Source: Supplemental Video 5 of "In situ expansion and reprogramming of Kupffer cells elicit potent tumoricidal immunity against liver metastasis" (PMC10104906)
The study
The authors use attenuated E. coli carrying CRISPR plasmids to edit genes in Kupffer cells, the resident macrophages of the mouse liver, and test what losing the transcription factors MafB and c-Maf does in liver metastasis. They also test human macrophages in culture.

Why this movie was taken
It is live-cell imaging from the human coculture experiments. Macrophages differentiated from the THP-1 line express ZsGreen (green); HCT116 colon cancer cells express tdTomato (red). Yellow is where green and red overlap in the image. The macrophages are wild type (WT) or double-deficient for MAFB and MAF (DKO); in the related coculture assays they were primed with ClearColi (E. coli with attenuated LPS) and human M-CSF. The opening card announces the WT coculture; the caption names DKO, so a DKO part probably follows, and the genotype in the last frame is not certain. The printed clock is hour:minute:second and reads 3:59:53.88 in the last frame. Frame interval not stated. Scale bar 10 µm.

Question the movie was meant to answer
How do WT and DKO macrophages physically interact with tumor cells in coculture, and do they differ?

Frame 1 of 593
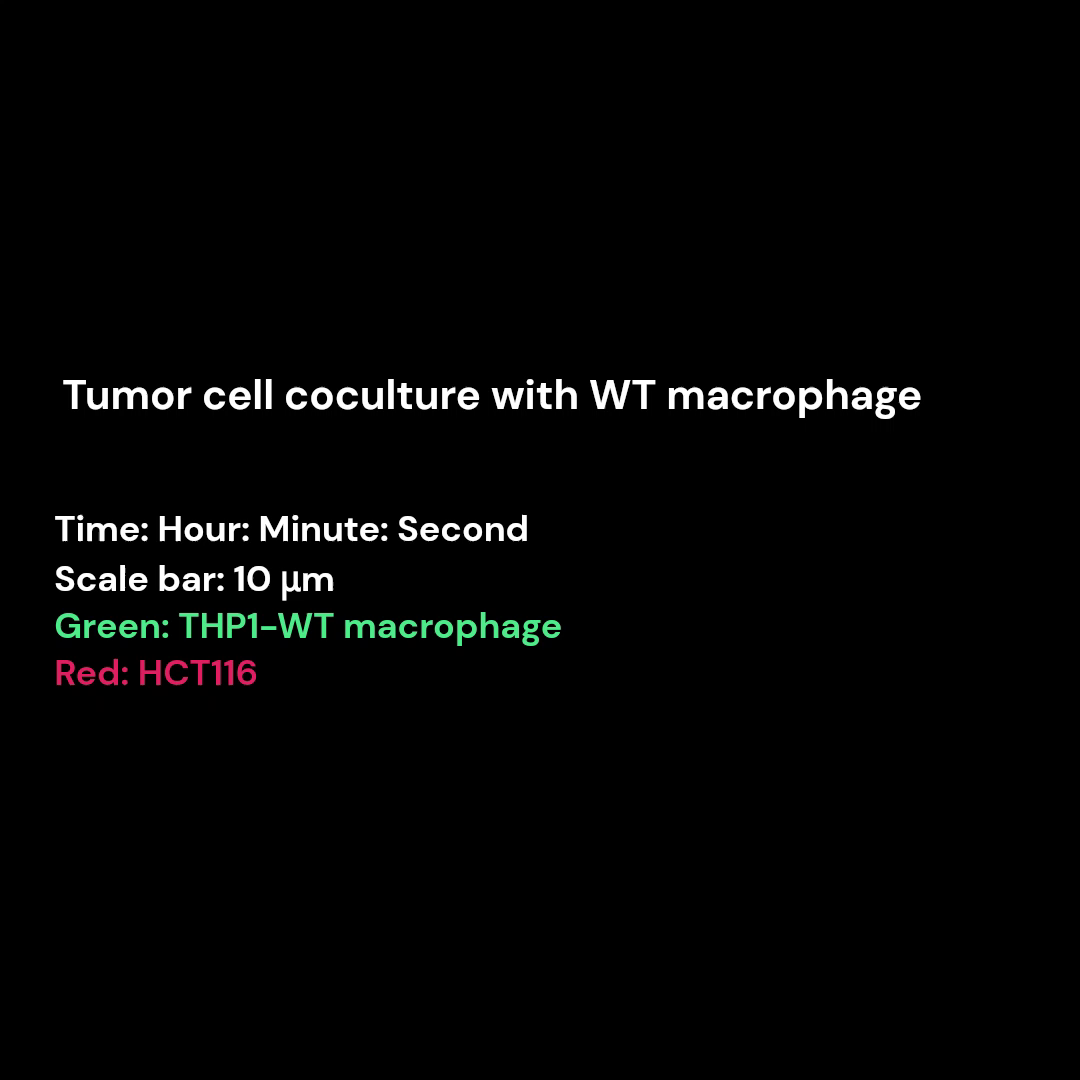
Human macrophages and colon cancer cells share a dish here as a stand-in for the meeting between Kupffer cells and tumor cells arriving in the liver. The macrophages, differentiated from THP-1 monocytic cells, carry ZsGreen; the HCT116 cells carry tdTomato, so each fluorophore reports whose cytoplasm is where. Macrophages normally probe neighbours with actin-driven ruffles and protrusions. Whether they engulf a living tumor cell depends on the balance of "eat me" signals, such as surface calreticulin or bound antibody, against "don't eat me" signals, chiefly tumor CD47 engaging macrophage SIRPα. If uptake wins, actin drives a phagocytic cup around the target, and the phagosome then fuses with lysosomes.

MAFB and MAF help hold macrophages in a mature, weakly proliferating, resident-like state. Losing both could therefore change macrophage number, motility, adhesion or appetite for tumor cells; the movie can address contact and uptake directly. Overlap of the two markers alone would not prove engulfment, since one cell lying over another also gives it; enclosure followed by tdTomato moving with the macrophage would be stronger.

No cells are visible yet: this card only announces the wild-type coculture, the baseline with both factors intact, so the starting state of either population remains unknown.

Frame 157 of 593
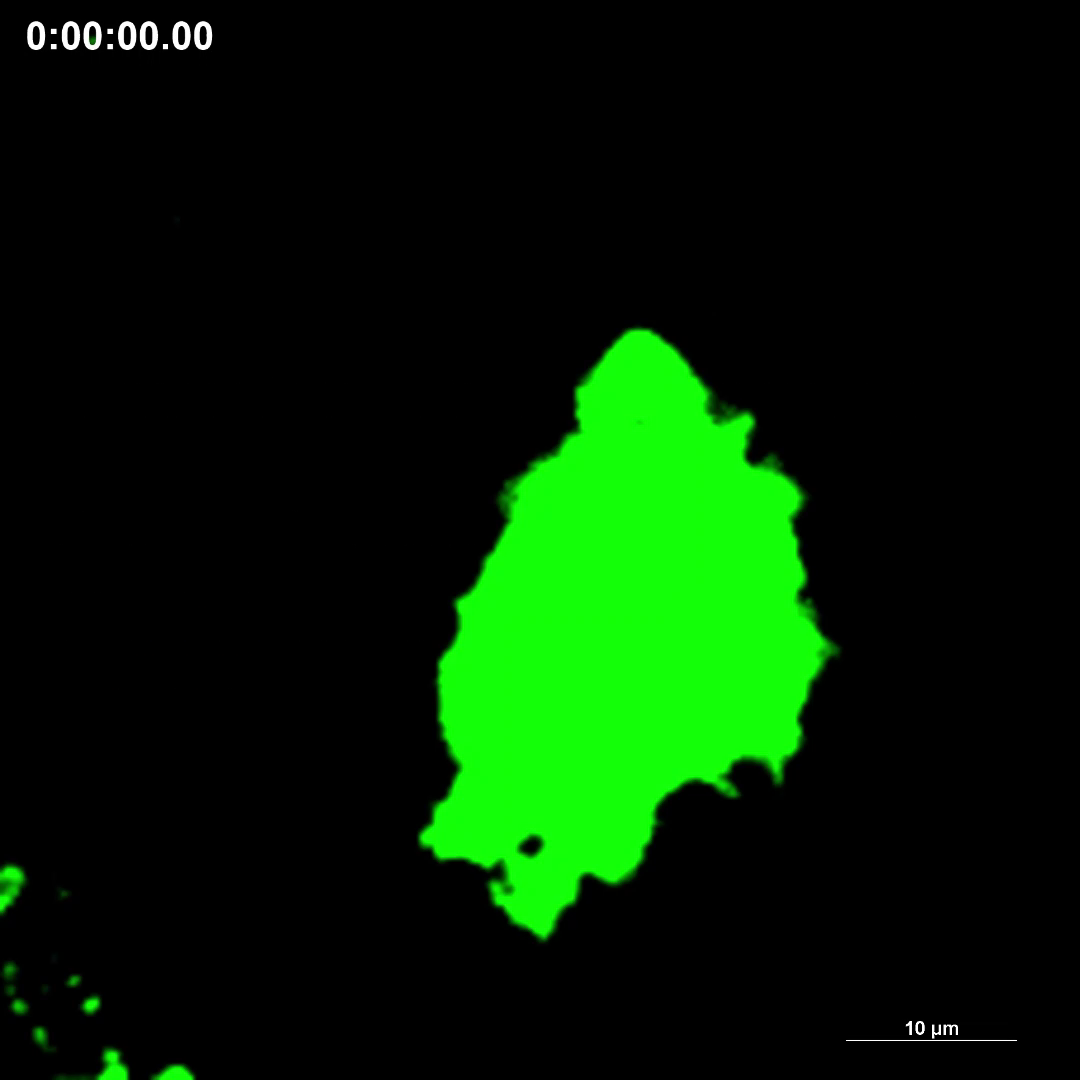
At clock zero, a wild-type macrophage, going by the opening card, is spread on the dish with no visible tumor partner. ZsGreen fills a cell about 36 by 25 µm, consistent with a well-attached, differentiated THP-1 macrophage rather than a small, round monocyte. Its irregular edge carries lobes and short, tapering projections, probably actin-driven ruffles and filopodia, although some could be retraction fibres left as the margin withdraws; one time point cannot distinguish them or give a direction of travel.

A ZsGreen-free pocket about 1.5 µm across near one end could be a macropinosome or other vacuole, or a gap between folded protrusions. Saturated signal hides the nucleus and most other compartments. The puncta and lobes at the edge of the field may belong to a second macrophage or be shed fragments.

No tdTomato is visible, so this is a pre-contact baseline: neither tumor cell contact nor engulfed tumor material can be identified yet.

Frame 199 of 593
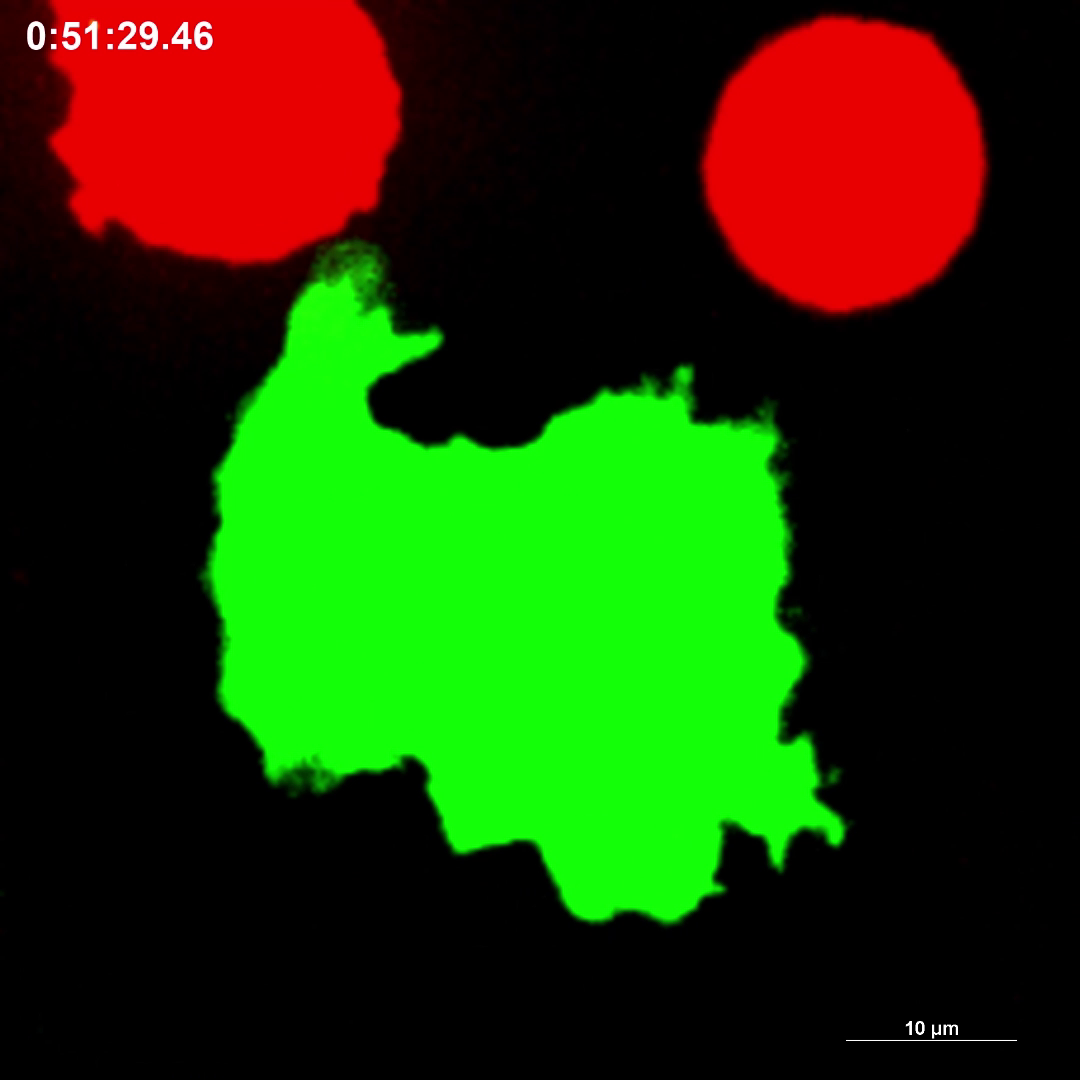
The macrophage has gone from probing empty space to reaching a tumor cell, but it has not begun to engulf it. By 14 min it had pushed out an arm that curled away from the tumor cell already nearby. By 26 min broad lobes extended on several sides, including away from that cell, so the early protrusions look exploratory, probably driven by branched actin. Only between 39 and 51 min did an arm about 10 µm long reach the tumor cell's margin. Its dim, ragged tip, which only just meets that margin, suggests a thin ruffle. Directed attraction and chance contact both remain possible.

The macrophage's footprint has grown about 1.75-fold since clock zero, much of it as the arm went out after 39 min. This indicates spreading, although a changed focal plane could contribute. The ZsGreen-free pocket was gone by 14 min, so it was transient.

Both HCT116 cells are round and not spread. The touched one has kept its place to within about 2 µm since 14 min, so the macrophage came to it rather than the reverse. It carries small bleb-like projections mostly away from the arm, so they are not evidence of attack. Without marker overlap or a surrounding cup, this is contact at most.

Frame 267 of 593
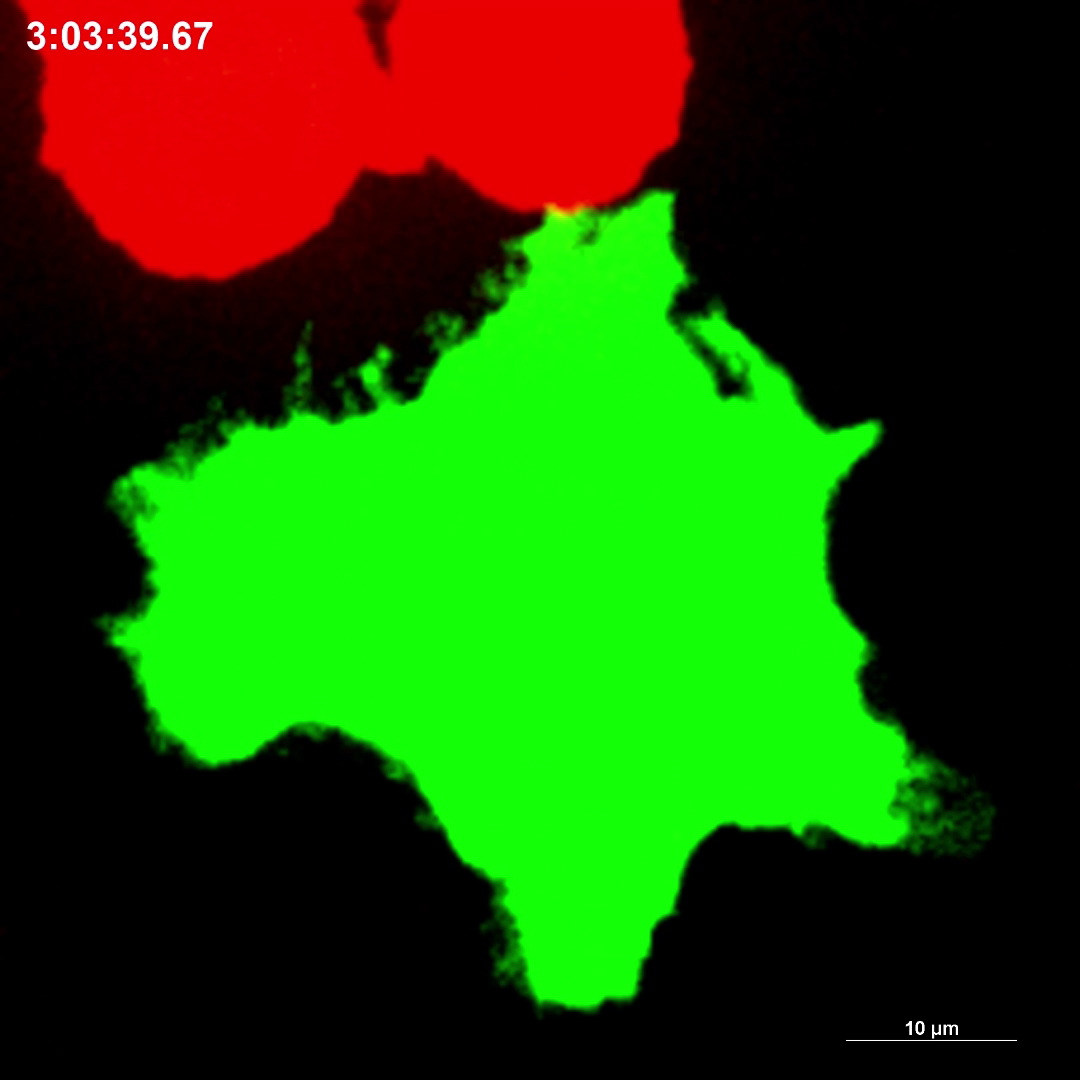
The macrophage keeps spreading and sampling tumor cells without committing to engulfment. Its first touch did not last: by 1:04 the arm had shrunk to a spike about 5 µm short of the tumor cell, which remains intact. The footprint nevertheless went on growing, to about 2.5 times its clock-zero area by 2:47 to 3:04. Since the body barely moves and several arms hold their positions from about 1:42, they are probably anchored by adhesions while ruffles explore around them.

At 1:42 a tdTomato fragment about 2 µm wide sat in the crook of a new broad lobe with slight marker overlap. The first tumor cell had carried a bleb of a few micrometres toward that lobe at 1:29, gone by 1:42, so the fragment may be that bleb. By 1:58 a similar fragment lay free beyond the macrophage, so if it is the same one, it escaped; by 2:30 none was visible, which does not show uptake.

Between 2:30 and 2:47 another tumor cell arrived at the tip of that lobe, already extended for over an hour, so this contact owes much to tumor cell movement or drift. At 3:04 it is still touching, with overlap confined to about 3 µm of the interface and a smooth tumor cell outline: close apposition, with no phagocytic cup.

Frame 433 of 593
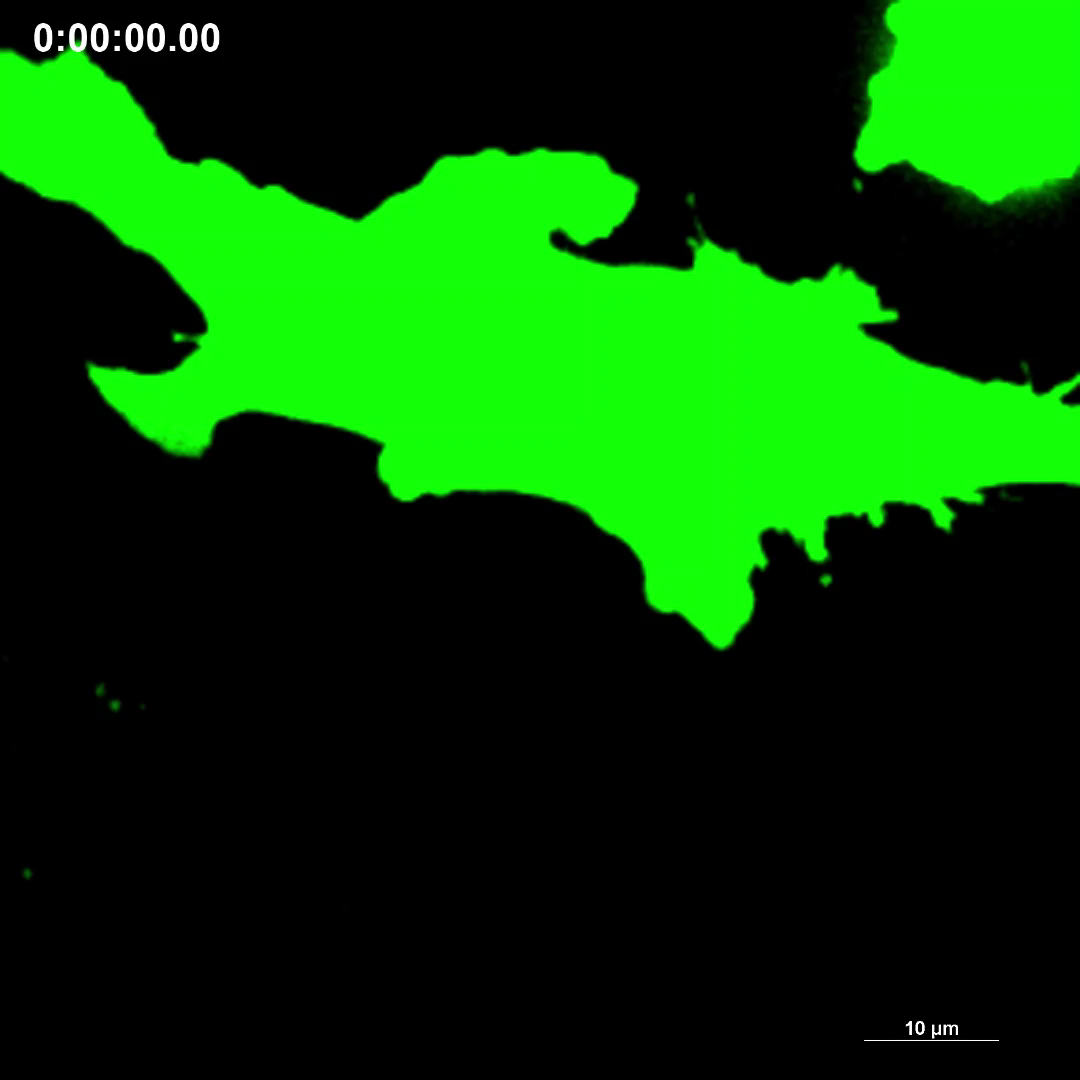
A new coculture begins here, with macrophages lacking both MAFB and MAF, so differences from the last note are between cells, not a response over time. At clock zero these DKO macrophages, like the wild-type cell at its own start, have no tdTomato tumor cell in view: this is again a pre-contact baseline.

ZsGreen forms a continuous stretch over 80 µm long that leaves the field at both ends, against about 36 µm for the wild-type cell at clock zero. This may be one strongly elongated, well-adhered macrophage or several touching ones, since saturated signal hides boundaries and nuclei. One lobe curls back around a narrow ZsGreen-free gap, probably a folding ruffle or an overlapping neighbour; with no target inside, it is not evidence of a tumor-engulfing cup. Spikes a few micrometres long along one margin could be filopodia or retraction fibres. Another macrophage lies nearby.

Losing both factors clearly still permits spreading and protrusion, but one field cannot attribute the elongation to genotype.

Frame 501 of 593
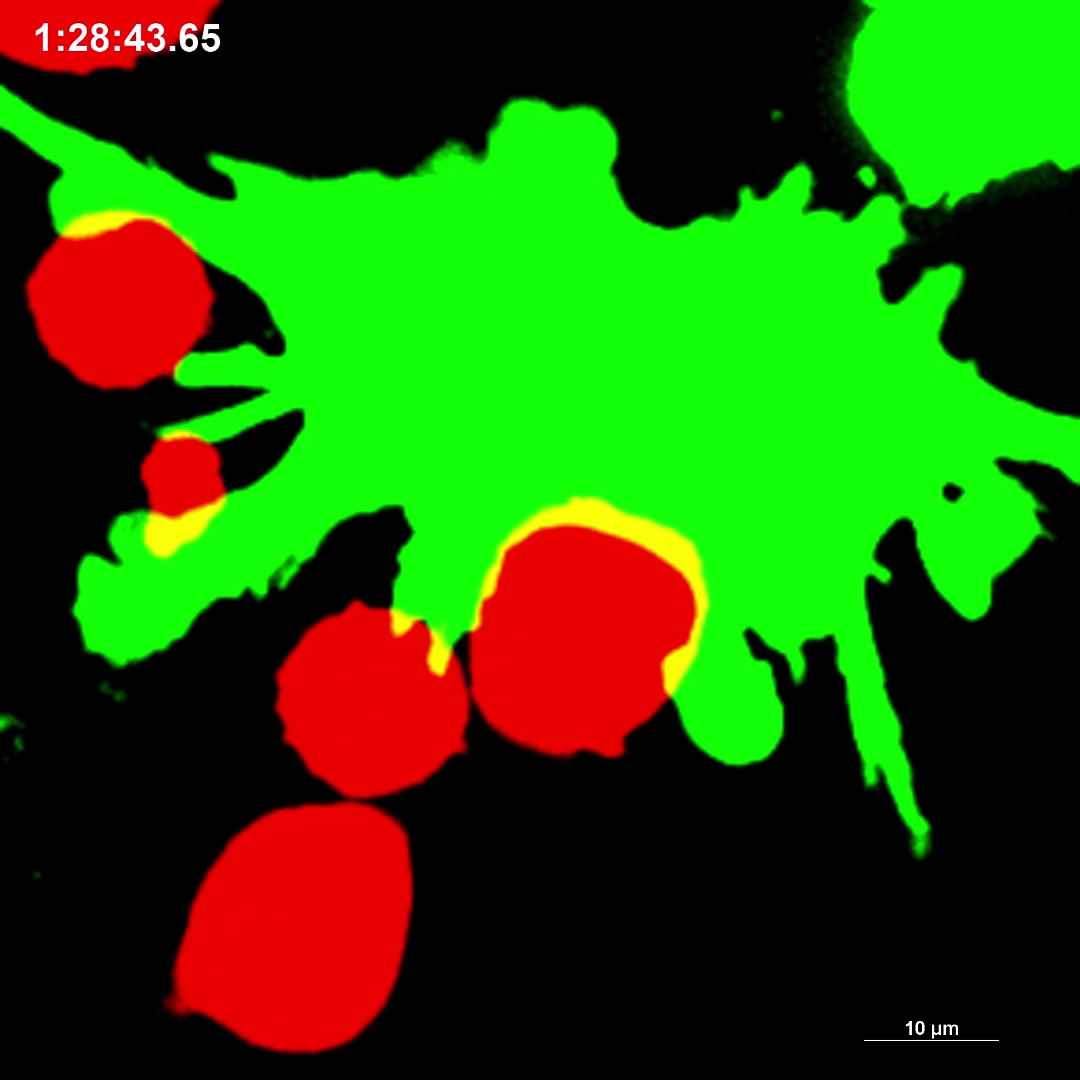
The DKO macrophage has moved from brief contacts to partly wrapping one HCT116 cell, the nearest thing yet to a phagocytic cup. It has touched this cell, about 17 µm wide, since at least 51 min. Between 1:03 and 1:28 the cell shifted only about 1 µm while contact spread from about 30% to 60% of its outline, with macrophage lobes on both flanks. The macrophage therefore probably advanced by actin-driven growth along the surface. The far side remains free, so this is not engulfment, and the macrophage could simply be lying over or under the cell.

Contact alone does not predict commitment: a tumor cell broadly overlapped at 37 min was gone from that site by 51 min, and another left an arm by 1:03. A third, about 13 µm wide, has stayed against a long macrophage process since 1:03, yet only a crescent of it overlaps. By 1:28 two arms also touch a tdTomato body about 9 by 6 µm, perhaps an apoptotic fragment.

A long arm without any target grew by 51 min and then thinned, so exploration continues. Contacts exceed those of the wild-type cell, but more tumor cells arrived here, so genotype is not separable from opportunity.

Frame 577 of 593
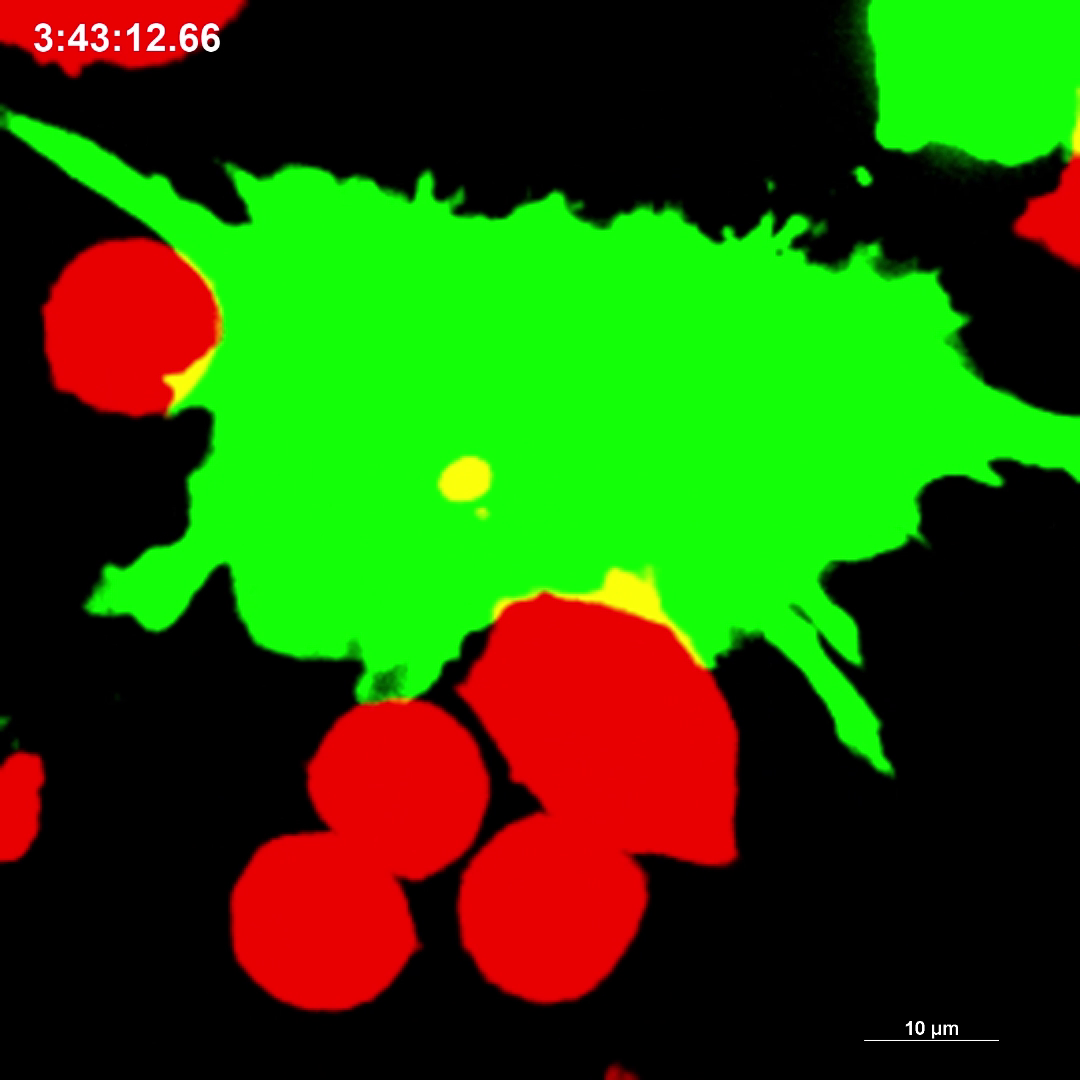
The DKO macrophage appears to keep a piece of tumor cell rather than swallow a whole one, which resembles nibbling (trogocytosis), though the origin of the piece is uncertain. The partial cup failed: contact fell to about 40% of the HCT116 cell's outline by 1:41, and a lobe that regrew along one flank at 1:54 was gone by 2:06. At 1:54 a new tdTomato body about 3.4 µm wide lay at the macrophage's edge, about 1 µm clear of that cell in this plane. By 2:06 a similar body abutted the cell, at 2:20 a neck joined them, at 2:37 the neck was thin and dim, and by 2:53 it had parted as the cell receded about 4 µm. It could be a bleb whose stalk first lay out of plane and was then pinched or pulled off, or a loose fragment that briefly docked. It stays inside the macrophage outline through 3:43, consistent with a phagosome, though a fragment above or below would look similar. A speck under 1 µm has joined it by 3:43.

The tumor cell survives, becoming angular and spread, probably through adhesion. The earlier larger body left the arms by 1:41 without visible uptake.

Nearby, a tumor cell rounded to about 17 µm by 3:09; two cells of about 13 µm occupy its place at 3:43, probably daughters of a division, so this tumor population still seems viable.

